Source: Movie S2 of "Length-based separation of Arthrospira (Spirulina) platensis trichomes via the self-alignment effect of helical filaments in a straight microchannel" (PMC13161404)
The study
The authors pump a suspension of A. platensis strain NIES-39, a cyanobacterium that forms helical multicellular filaments (trichomes, about 10 µm in diameter and roughly 100 to 600 µm long), through a long straight PDMS microchannel that opens into an expanding channel with five outlets. They film single trichomes and sort their behaviour in the straight channel into lettered flow patterns.

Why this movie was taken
It shows typical trichomes of two of these categories, labelled Pattern D and Pattern E in turn, in the expanding-channel region. The narrow straight channel is at the left and widens to the right; the dark lines are the channel walls. Imaging is greyscale, with no fluorescent marker, on an inverted microscope with a high-speed camera (2 µs exposure, 2900 frames per second for the study's videos). The main device has a straight channel 200 µm wide and 50 µm high. Flow rate and playback speed are not stated for this movie; there is no printed clock or scale bar.

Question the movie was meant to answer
What shape, orientation and position does a trichome of each category have, and what path does it take as the channel widens?

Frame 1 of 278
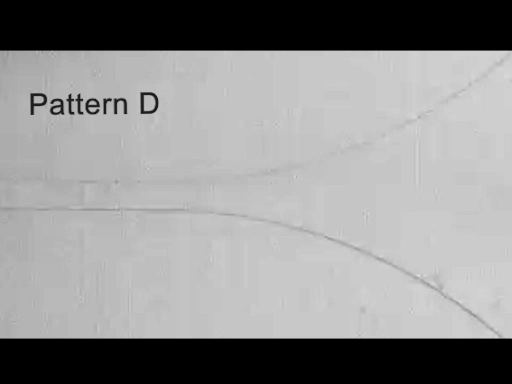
Arthrospira platensis grows as a trichome, a single row of cells joined end to end across shared cross-walls and coiled into an open helix. How the coil forms is not known, but coiling itself makes a helical trichome much harder to bend than a straight one (PMC5945045). The stiff cell envelope probably carries that load, so the filament should behave as a flexible spring that flow can still bend, stretch or turn. Helical trichomes of this species glide at only about 0.02 µm per second (PMC5945045), so in pumped flow a trichome is essentially passive cargo.

In the straight channel, fluid is fastest mid-stream and slowest at the walls. This shear tends to rotate an elongated body, and a trichome of 100 to 600 µm can span much of the 200 µm width or exceed it, so its ends may feel very different speeds and the walls may limit its turning. Where the channel widens, the flow slows and spreads sideways, which could reorient the filament or carry it toward a particular outlet. The experiment asks whether a trichome's shape, orientation and position on arrival set that path.

No trichome can be made out yet in either the straight segment or the expansion, only the channel walls. The Pattern D filament has probably not entered view, so its shape and path remain unknown.

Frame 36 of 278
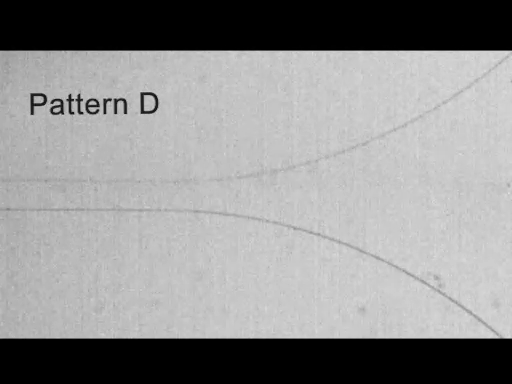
No trichome is recognisable in the straight channel or the expansion during this interval, so the system shows no visible biological change. The few small marks near the diverging wall stay in place, unlike cells carried by pumped flow, and are not evidence of a filament.

If the channel is the stated 200 µm wide, a trichome of 100 to 600 µm would be roughly half to three times that width in length and should show as a distinct thread if it were in view, although heavy image smoothing in the first frames could hide a faint one. The empty stretch says little about how thickly the suspension is seeded, because the clip was cut to show one chosen filament; in Movie S1 of the same paper, trichomes often travel in overlapping groups. What the empty channel does offer here is a clean start: no neighbour is in view to collide or tangle with the filament that follows. The Pattern D filament's form and route remain unknown.

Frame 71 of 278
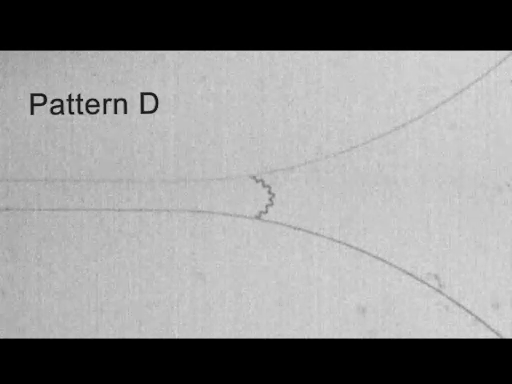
The Pattern D trichome travels as a U lying across the channel, its bend leading downstream and its two ends trailing beside opposite walls. It holds this shape along the visible straight segment, so the bend formed upstream, probably because mid-stream fluid pushed the middle ahead while slow fluid, or wall contact, held back the ends. With an end near each wall, the filament has little room to tumble. Its helical turns remain distinct, so the flow bends the axis without unwinding the coil. If the channel is 200 µm wide, the trichome is roughly 400 µm long.

As the walls diverge, the trichome slows and its U opens into a shallower arc, the ends spreading while staying near both walls. Decelerating, sideways-spreading flow would let the trailing ends catch up with the bend and draw the arms apart. Elastic recoil of the bent filament may help; these frames cannot separate the two. The filament remains near the midline and has not committed to an outlet.

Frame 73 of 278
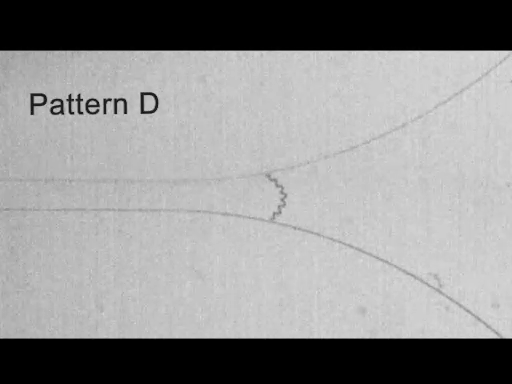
The Pattern D trichome keeps unbending as the channel widens. Its ends now advance about a tenth farther than its bend, so the arc grows shallower while the span between the ends increases by about 8 to 10%. The ends stay beside the diverging walls, and the filament remains crosswise near the midline.

The length along the filament's axis stays the same within error and its turns remain visible, so the extra span comes from straightening the bent axis rather than stretching the coil. The envelope-stiffened cell chain appears to resist extension more than bending.

Local drift can explain the unbending by itself. The trailing ends lie farther upstream, where the channel is roughly 15% narrower than at the bend, so the same flow should run about that much faster past them, close to the gain they make. Slow fluid right at the walls would work against this, so tension along the linked cells or elastic recoil could still help, but neither is required. No outlet is favoured yet.

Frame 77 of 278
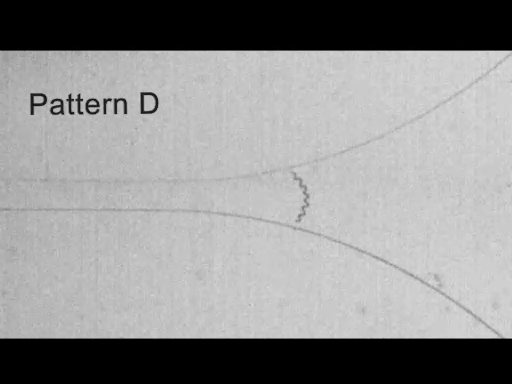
The Pattern D trichome now lags behind the widening channel, so its ends lose their place beside the walls. The local channel width grows by roughly 23%, but the end-to-end span grows by only about 8 to 10%, opening clear gaps at both ends, the larger at the lower wall. The ends still advance about 12% farther than the bend, making the arc shallower, while axial length stays constant and the helical turns remain visible.

The linked cells therefore continue to straighten rather than stretch apart. Unbending carries on at the same relative rate after the gaps appear, so wall contact is not needed; faster fluid around the upstream ends still predicts nearly the whole gain. The trichome slows by only about 11%, half of what the widening alone would give. Wall friction on its ends had probably been holding it back, although a fast mid-stream core that persists into the expansion could look the same. The filament still travels crosswise near the midline, with no outlet favoured.

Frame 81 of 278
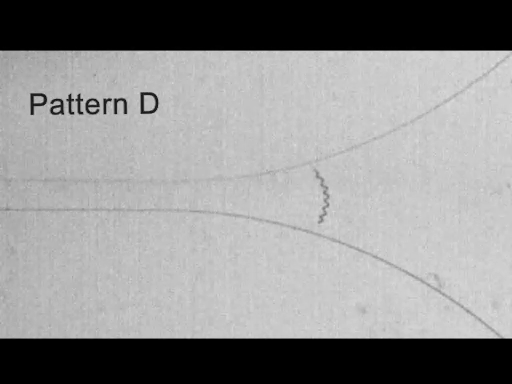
The Pattern D trichome goes on straightening across the expanding flow, and it has now used up most of its bend: the arc is only about half as deep as the U it arrived in. Its ends advance about 12% farther than its middle, so the arc flattens again. The end-to-end span rises by roughly 6%, to a little over nine-tenths of the filament's axial length, which does not change measurably. The linked cells keep their coil, with the spacing of the helical turns unchanged, so there is no sign of stretching.

The channel where it lies widens by about 20%, so the trichome cannot spread as fast as its surroundings and the gaps at both ends grow. This fits a spring-like cell chain that bends more readily than it lengthens, so fluid probably slips outward past its ends.

The ends' gain still matches the faster fluid expected upstream of the bend, so decelerating flow remains a sufficient cause, with elastic recoil possible but not needed. The filament stays crosswise and near the midline, with no outlet chosen.

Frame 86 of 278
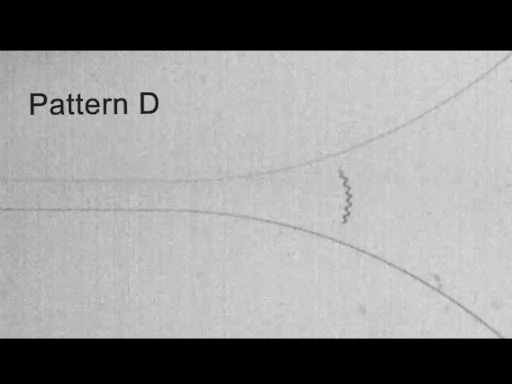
The Pattern D trichome has nearly stopped spreading, though the flow around it has not. The channel at its position widens by about a fifth, but the end-to-end span rises by only about 3% and the gaps to both walls grow. The ends still advance about 10% farther than the middle, so the arc loses nearly a quarter of its remaining depth but keeps a shallow downstream bow.

The spacing of the helical turns does not open measurably. Sideways drag at this flow is therefore probably too weak to stretch the coil noticeably, and the envelope-stiffened cell chain drifts almost as one piece while fluid slips outward past its ends. The bow shrinks because the flow slows along the channel and the trailing ends close up on the middle, so the straightening does not show that elastic recoil is at work.

The filament still travels crosswise near the midline, keeping a slight tilt of about 5°, with one end leading the other. It shows neither tumbling nor drift toward a side outlet.

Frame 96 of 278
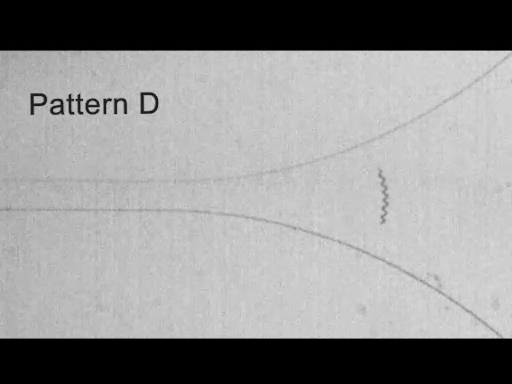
The Pattern D trichome is completing its change from a U to a nearly straight, crosswise coil. Its ends advance 5 to 10% farther than the middle, and the downstream bow shrinks by roughly a third. The end-to-end span changes by only 2 to 3%, which fits geometry: taking the last bend out of a shallow arc adds little span. A levelling span therefore does not mean straightening has stopped.

The channel at the trichome widens by about 35%, yet the spacing of the helical turns does not increase. The linked cells still resist lengthwise stretching while their axis unbends. The filament slows by a little over a fifth as it travels, as expected in direction where the same flow fills a wider channel, and the shrinking bow roughly keeps step with the slowing. That is what passive drift predicts, so elastic recoil need add little.

The trichome stays near the midline while its tilt falls from about 5° to 3°, so it is probably heading for a central outlet, though none is in view.

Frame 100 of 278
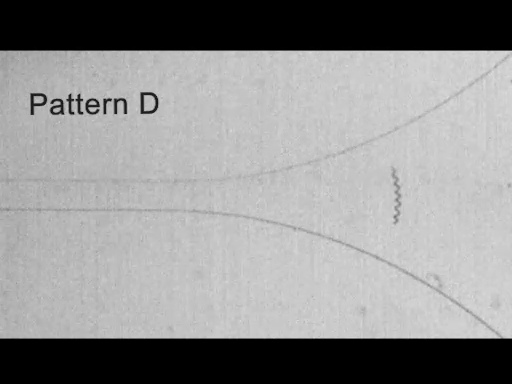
The Pattern D trichome now drifts as a crosswise coil that is still straightening slowly. Its ends advance only a few percent farther than its middle, but the downstream bow loses about a sixth of its depth, a little more than the filament's own slowing of about a tenth. The local channel width grows by roughly a tenth, while the filament's span stays the same within error. The helical turns remain distinct without measurable opening, so the linked cells show no sign of stretching.

The filament covers less than half the local width, with both ends well clear of the walls. If this chamber is also about 50 µm high, drag from its floor and ceiling should flatten the velocity profile away from the sidewalls. That would leave little lateral shear to bend or turn the coil, consistent with its steady course near the midline and with a bow that decays rather than renews. My first note probably overstated shear across mid-stream for this wide part of the device.

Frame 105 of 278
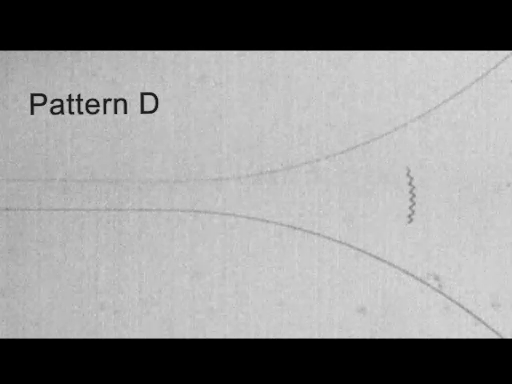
The Pattern D trichome keeps drifting as one unit, crosswise and near the midline, with almost no change in form. It advances over about half the straight channel's width, slowing by about 7%. The local channel widens by roughly 10%, but the filament's span and helical turns stay the same within measurement error, while its downstream bow and its tilt of about 2° shrink by amounts close to the error.

The persistence of the bow is not evidence that the cell chain is resisting further straightening. A passive arc whose ends simply trail the middle should lose bow only as fast as the flow slows, which over so short a stretch is a few percent, about what is seen. Some of the curvature may be built into this trichome's relaxed axis, but nothing here requires it. Fluid still spreading sideways evidently does not pull the coil open or turn it, and no outlet is in view.

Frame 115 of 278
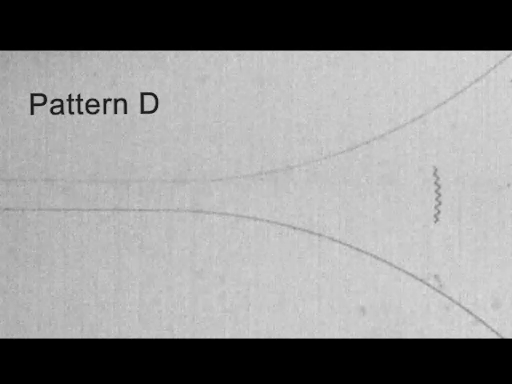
The Pattern D trichome still drifts as a nearly rigid crosswise coil near the midline while its axis straightens slowly. It covers about nine-tenths of the straight channel's width, its pace falling by about 15%. Its ends advance about 4% farther than its middle, and the slight bow loses between a fifth and a quarter of its depth, somewhat more than the slowing alone predicts. Decelerating flow that lets the trailing ends gain on the leading middle probably does most of this, and recoil of the cell envelope may add a little. Rolling of the helix does not explain it, because each helical turn keeps its place along the filament and the coil shows no rotation about its long axis.

The local channel widens by about 20%, so the filament now spans only about a third of it, yet its length and helical turns do not measurably change. The linked cells thus keep their coil while fluid spreads around them. The trichome remains on a central course, with its outlet still unseen.

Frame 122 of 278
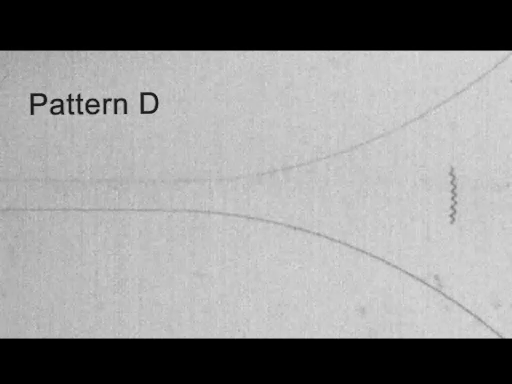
The Pattern D trichome keeps riding the slowing flow as passive cargo, a nearly straight coil still lying crosswise near the midline. It advances by about half the straight channel's width, at a pace roughly 10 to 12% slower than over the preceding interval. That slowdown is about what a fixed flow spreading into the wider channel predicts, so the cell chain is probably moving at close to the local fluid speed, with no sign of self-propulsion.

The ends keep gaining slightly on the middle, and the remaining bow loses about a sixth of its depth, more than the measurement error. The axis is therefore still relaxing toward straight, faster than the slowing alone would give, which leaves room for a small contribution from elastic recoil. The tilt falls to about 1° or less. The channel widens by about a tenth while the filament's span and helical turns do not measurably change, so sideways-spreading fluid still does not open the coil. The trichome neither tumbles nor drifts sideways, which keeps a central outlet most likely, though none is in view.

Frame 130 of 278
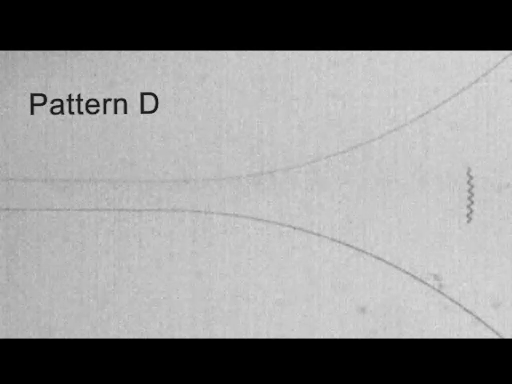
The Pattern D trichome keeps its coil and its crosswise pose while the slowing flow carries it on near the midline. It advances by a little over half the straight channel's width, slowing by a little under a tenth. Its span does not change; only a trace of the downstream bow remains and the tilt is now under 1°, so the axis has become almost straight and square to the channel. The local channel widens by about a tenth, leaving the filament covering only about a quarter of it.

About seven helical turns can be followed, giving a pitch near 57 µm if the straight channel is 200 µm wide, the same within a few percent as when the filament was bent into a U. On that scale the coil is roughly 40 µm across. If the chamber is also about 50 µm high, the coil fills most of its depth, so the floor and ceiling probably keep the filament flat. They may also add drag along its length, though it still slows about as much as the widening predicts.

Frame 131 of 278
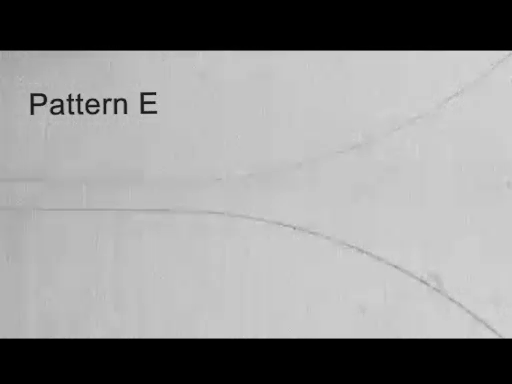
The Pattern D trichome does not leave by any biological or flow event. The movie cuts to a new recording labelled Pattern E, so the filament's disappearance between these frames says nothing about its fate. It was last seen as an intact, nearly straight coil lying crosswise near the midline, and its outlet was never shown, so a central exit remains an inference.

No Pattern E trichome can be made out yet in the straight channel or the expansion, although heavy image smoothing just after the cut could hide a thin filament. The wall outline and the marks by the diverging wall match the earlier clip, so this is probably the same device. That makes the comparison useful: if flow rate is also the same, a different path would point to the filament's own length, coil stiffness, or arrival shape and position. With one trichome per category, those causes will be hard to separate.

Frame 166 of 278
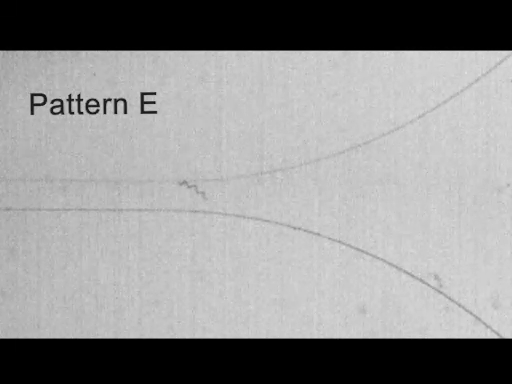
The Pattern E trichome arrives oblique and rolling: it spins about its own long axis while the flow carries it. Its zigzag outline slides steadily along the filament and recurs about every ten frames, roughly one and a half turns over about six channel widths. Its trailing end lies at or against one sidewall and its leading end reaches just past the midline, at a steady tilt of about 30° to the flow, without tumbling. If the channel is 200 µm wide, the filament is roughly 230 µm long, about three-fifths of the Pattern D trichome, and more loosely coiled, with a pitch near 72 µm.

The axis is gently bowed, turning by about 40° from end to end, with the wall-side part lying flatter along the wall. The bow keeps facing the same way while the coil rolls, so flow or wall contact probably imposes it; a built-in curve would roll with the filament. Shortness and envelope stiffness probably keep this bend shallow where the longer filament folded into a U. Shear across the channel's depth could drive the roll, if the filament rides off mid-depth. It moves about a tenth faster than the Pattern D trichome did here, and reaches the expansion off-centre, so its path can be compared with Pattern D's central course, though length and position differ together.

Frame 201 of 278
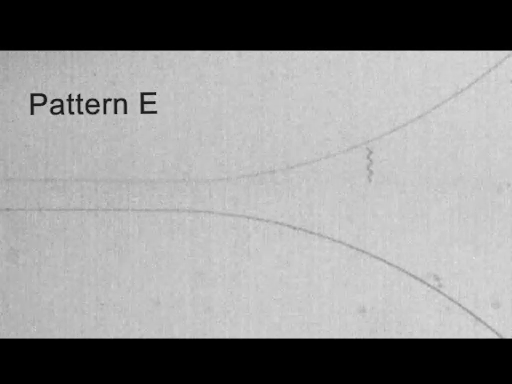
The Pattern E trichome swings from oblique to almost fully crosswise, a turn of about 55 to 60°, while its flow-borne path bends off-centre and it goes on rolling about its long axis, by about two more turns. Its wall-side end, which was trailing, catches up with the inner end. Wall shear should have held that end back, so the decelerating, sideways-spreading flow is probably doing the turning: fluid upstream gains on fluid ahead, and divergence pulls the filament across the channel.

The short cell chain also loses its gentle bow and becomes straight, with its length and the pitch of its turns unchanged. It therefore rotates and unbends together, as the longer Pattern D filament unbent, and straightens as it leaves the wall-bounded channel, which fits a bend imposed there. Most of the turn happens while one end still touches or nearly touches the wall; a clear gap opens only near the end. The trichome slows to under a third of its entry pace, as the nearly fourfold wider channel predicts.

The centre shifts from about a quarter to a fifth of the local width from the nearer wall. The whole filament now lies on one side of the midline, so a side outlet looks likely, though none is in view.

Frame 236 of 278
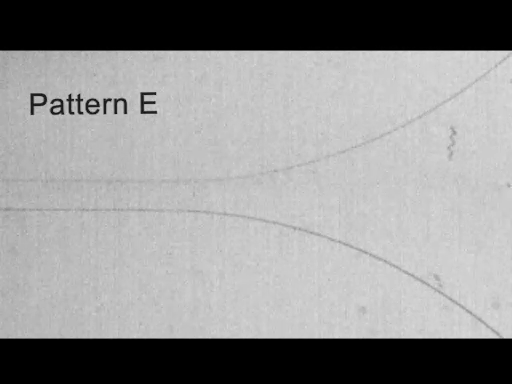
The Pattern E trichome is now carried as an off-centre crosswise coil that follows the spreading flow outward. Its centre stays about a fifth of the local width from the nearer wall even though the channel widens by nearly four-fifths. The growing wall gap therefore fits a passive body keeping its streamline, without needing active steering or a push off the wall. Its advance slows by about 40%, as spreading flow predicts.

The coil keeps rolling, by a little under one turn. The roll slows along with the advance, still about one turn for every three to four straight-channel widths travelled, so it is driven by the passing flow and not by gliding motility. Early on, the wall-side end draws level with the inner end and then leads it, leaving a tilt of 5 to 7°. Upstream fluid catching up cannot by itself carry that end past level, so flow curving around the diverging wall may be locally faster on that side. The tilt holds through different phases of the roll, so it belongs to the axis and is not a by-product of the helix turning.

The cell chain stays straight and its length and pitch barely change. An off-centre outlet remains likely, but none is visible.

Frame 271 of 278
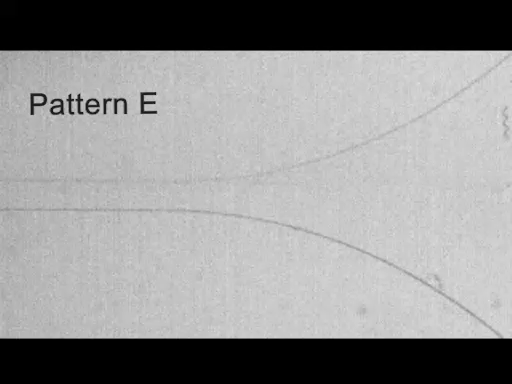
The Pattern E trichome keeps riding the diverging flow outward on its side of the midline, reaching the edge of view before any outlet appears. Its path steepens from about 18° to 24° toward the wall, while its downstream advance slows by a little over a quarter, close to what the widening predicts. Its centre remains roughly a fifth to a quarter of the local width from the nearer wall, as expected of passive cargo on one streamline. Its roll about the long axis slows too, to about half a turn over this stretch.

The residual tilt gradually disappears: the inner end catches up and then edges a few degrees ahead, leaving the coil almost exactly crosswise to the channel. Outward-fanning flow tends to turn a rod square to its local path, which probably explains the direction of this change, although the coil is still about 20° short of square to that path. The change is steady while the helix rolls, so rolling is unlikely to produce it.

The linked cells keep their length and between three and four turns, without visible stretching. The clips support central versus off-centre paths, but one trichome each cannot separate length from entry position.

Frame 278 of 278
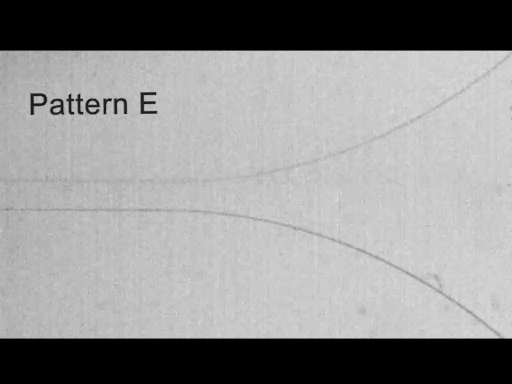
The Pattern E trichome is carried out of view broadside, still an off-centre coil lying almost square to the channel. Its helical turns cross the edge of view almost together, over an advance of only about one coil-width, as expected of a crosswise filament, although too little stays visible to measure any further turning. Nothing suggests that the cell chain bends, stretches or breaks before it leaves, and its outlet remains unseen.

Both trichomes thus end crosswise by different routes: the longer Pattern D filament unbends from a U, while the shorter Pattern E filament loses a slight bow and swings round from an oblique pose, rolling about its long axis as Pattern D did not. Decelerating, spreading flow probably drives both changes, with length and envelope stiffness setting how far each coil bends beforehand. Lateral course seems to follow entry position, since D straddles the midline and E stays to one side. Neither needs active movement, but one filament per pattern cannot establish a rule.

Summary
Arthrospira platensis* trichomes are chains of cells joined end to end and held in a helix, probably by the stiff cell envelope. In this flow they behave as passive elastic cargo. Times are frame numbers because playback speed is unstated.

No trichome is recognisable until frame 41, when the Pattern D trichome enters the straight channel as a U, bend leading and ends at opposite walls. As the channel widens (from about frame 64) it unbends, mostly by frame 96, then drifts crosswise near the midline while its last bow and tilt fade through frame 130. Its helical pitch, near 57 µm if the channel is 200 µm wide, does not measurably change, and the coil does not roll.

The movie cuts to Pattern E by frame 131. At frames 147 to 148 a trichome about three-fifths as long and more loosely coiled (pitch near 72 µm) enters oblique and gently bowed, its trailing end at one wall. It rolls about its long axis throughout, about five turns in all. By frame 201 it has straightened and turned almost crosswise, and it is carried off-centre out of view by frame 278. Decelerating, spreading flow probably drives both changes: the D filament's trailing ends gain on its middle about as much as their faster upstream fluid predicts, so elastic recoil need add little. Nothing suggests active movement.

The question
The movie answers it partly. The Pattern D trichome arrives as a U straddling the midline (frames 41 to 64), opens as the channel widens (frames 64 to 96) and keeps a central, crosswise course (frames 96 to 130). The Pattern E trichome arrives gently bowed, tilted about 30° to the flow and on one side (frames 148 to 166). It turns crosswise (frames 166 to 201), then moves outward on that side, about a fifth of the local width from the wall (frames 201 to 278).

Shape, orientation and path within view are clear for these two. No outlet is shown, and one trichome per category cannot show what is typical or separate filament length from entry position.

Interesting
First, D's axis bends sharply while its pitch changes by no more than a few percent. This could mean that bending costs the coil less than stretching, protecting cell junctions, even though coiling makes these trichomes stiffer to bending than straight ones (PMC5945045). I am moderately confident, since the stretching load is unknown. Magnified pitch measurements across flow rates, before and after mild lysozyme or osmotic treatment, would test the envelope's role.

Second, the longer trichome is folded and the shorter one only slightly bowed. Length may set a buckling threshold, which would make filament fragmentation change how trichomes travel, but their pitches and wall contacts also differ. Confidence is low, with one filament each. Cutting trichomes from one culture to different lengths and matching their entry positions would test it.

Third, E rolls about its long axis and D does not. E's roll keeps pace with its advance, about one turn every three to four straight-channel widths, so flow probably drives it, perhaps because E rides nearer the floor or ceiling where speed changes with depth. E's early bow does not roll with it, which argues that flow or the wall imposes that bend. Confidence is high in the roll and low in its cause. Focusing at several depths, or tracking trichomes of opposite handedness, would test whether depth or the helix itself sets the roll.

